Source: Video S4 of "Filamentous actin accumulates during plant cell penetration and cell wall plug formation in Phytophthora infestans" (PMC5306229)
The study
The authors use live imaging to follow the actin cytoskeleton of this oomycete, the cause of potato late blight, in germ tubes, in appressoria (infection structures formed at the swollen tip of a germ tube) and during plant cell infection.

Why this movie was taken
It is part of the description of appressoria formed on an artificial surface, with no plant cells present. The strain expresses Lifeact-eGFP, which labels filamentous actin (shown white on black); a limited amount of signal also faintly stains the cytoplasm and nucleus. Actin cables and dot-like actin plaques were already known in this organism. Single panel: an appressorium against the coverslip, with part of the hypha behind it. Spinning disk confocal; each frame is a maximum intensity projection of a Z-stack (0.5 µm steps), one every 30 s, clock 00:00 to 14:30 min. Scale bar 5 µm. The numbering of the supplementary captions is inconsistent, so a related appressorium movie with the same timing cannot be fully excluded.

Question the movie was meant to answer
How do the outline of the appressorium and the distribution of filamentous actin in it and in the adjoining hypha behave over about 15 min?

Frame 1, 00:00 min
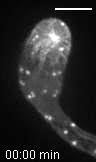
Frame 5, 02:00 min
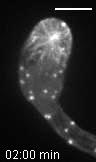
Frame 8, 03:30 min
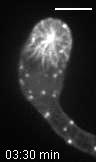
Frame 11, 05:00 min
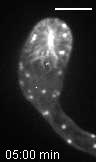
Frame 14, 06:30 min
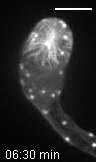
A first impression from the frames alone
The actin aster fades and returns repeatedly at almost one place, like a pulsing centre with a positional memory. Seen: the focus is a compact star at 00:00, diffuse at 01:00, large by 03:00-03:30, a rod at 05:00-06:00 and nearly gone at 08:30-09:00. It returns weakly from 09:30 to 11:30, is almost lost at 12:30 and is bright again at 14:30. Each new focus appears within roughly 1 µm of the last while the outline stays still. Established: the background mentions only cables and plaques, and the notes cite asters induced by glass contact in this species. Inference: the site outlasts the filaments, so something upstream (a contact patch, membrane domain or polarity cap) may keep the position while assembly switches on and off. The intervals look irregular and there are too few cycles to claim an oscillation.

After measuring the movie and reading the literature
Contact-point actin star fades and re-forms in place
In the one potato-blight germling filmed pressing on glass, the actin star at its contact point brightens, almost vanishes for about a minute and returns within about half a micrometre, most simply because a known contact-triggered star changes strength where the tip touches the glass.

When a Phytophthora infestans germ tube pushes against glass, actin cables gather into a star at the touching point. The first reader saw it fade and return in one place and proposed a positional memory. Force, depth over time and any upstream marker were not recorded, so the cause cannot be tested here. Everything below rests on one cell.

The fading and return are real. A small disc at the focus, relative to proximal cytoplasm, stands at 164-176 from 2:30 to 6:00, falls to 74 at 8:30, recovers to 124 at 10:30, dips to 88 at 12:30 and ends at 142. Six choices of disc give both troughs at the same times; the second is about three times the frame noise, but the early fade at 1:00 is not secure. Equal discs elsewhere vary far less, cytoplasm is flat and plaques stay bright, which argues against bleaching or gross loss of focus.

The same-place claim holds for frames in which a star can be seen: one peak frame from each of four bright phases gives a mean separation of 0.42 µm against 2.5 µm at random. Over all frames, the same search lands on plaques or the cell edge in 12 of 30, mostly when the star is faint, so its place then is unknown. Masking the plaques leaves too little area for a strong test. The rod-shaped star also wanders by over a micrometre. Two troughs without a repeat peak in the autocorrelation are not a rhythm.

A memory is not needed. Figure 5 matches this cell at 3:00, and its side view places the focus where the apex meets the coverslip. A dome touching glass at one point will rebuild a contact-driven structure there. The 2022 mechanostat study showed that the aster follows mechanical stimulation in place and strength, and that laser-induced asters assemble and dissolve within tens of seconds. The source authors describe waves leaving the star's centre and its loss from mature appressoria. Most likely, a contact aster fluctuates as the appressorium matures.

What remains new is small: I did not find in print that the star nearly vanishes and re-forms on the same spot while the outline hardly changes. If force was constant, the actin response would be intermittent or adapting; small changes in contact force or depth would look the same. None of the five other movies shows a second star on glass; the mature appressorium lacks one, as expected, and the plant-penetration movie gives only brief accumulations. Faster recording with separate Z slices and contact imaging in many cells would settle it.

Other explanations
1. Polymerisation waves from the centre, reported by the authors. For: text; core-to-flank correlation at about 2.5 µm slightly higher at +0.5 to +1 min (0.71-0.72 versus 0.62 at zero). Against: lag of one or two frames, no significance, other radii peak at 0 to +0.5 min. Compatible with the best explanation; about 45% that it contributes.
2. Persistent polarity or membrane patch upstream of actin, the first reader's idea. For: same-place return. Against: contact geometry already predicts it; no marker. About 20% as a cause distinct from contact.
3. Focus, Z-range or bleaching artefact. For: the focus is at the coverslip end of the stack (5c), so a small Z shift could lose it, and the movie alone cannot fully exclude this. Against: flat cytoplasm, sharp plaques around the focus, changing cable texture, return, Perfect Focus. About 8-10%.
4. Competition with plaques for actin or Lifeact. For: slow negative correlation. Against: frame-to-frame correlation is positive and both are high at the end. About 12%.
5. True oscillator: two troughs, no repeat peak; about 5%.

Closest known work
PMC5306229 (opened; source): same aster, same cell in Fig. 5, contact localisation, waves from the centre, loss at maturity. Left over: near-complete fade and same-place return.
PMC9187236 (opened, passages and one long section; not its supplement): nearest other paper. Actin mechanostat in the same species: force-gated aster at the contact point, stronger on stiff substrate, reversible in tens of seconds, inducible wherever the stimulus is placed. My word search of the main text for oscillation, waves and reappearance found nothing on repeated returns under sustained contact. It removes most of the need for positional memory.
PMC4371639 (abstract only): Candida Spitzenkörper moves to the touch point and is stably held there; different organism and structure.
PMC5409535 (abstract only): fission-yeast fusion focus, an actin aster at a cell contact; different process.
PMC5316839, PMC6171965, PMC9000090 (abstracts only): asters and pulsatile actomyosin in animal cortex or models; generic kinship.
Meijer 2014 (source ref. 21, tip waves) was not found in the open collection.

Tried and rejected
Radial-convergence score: failed its positive control at 3:00, dropped. Unbiased position tracking when the star is faint: captured by plaques; masking plaques leaves too small an area to be a strong test. Centrifugal-wave test: inconclusive at 30 s. Oscillation: no repeat peak. Early fade at 1:00: depends on the disc chosen (9-31 levels against noise of about 9), so not counted as a cycle. Plaque exchange: slow correlation negative but frame-to-frame positive. Bleaching and gross defocus: not supported. Penetration-movie edge measure missed a visible accumulation, so its low frames carry little weight.

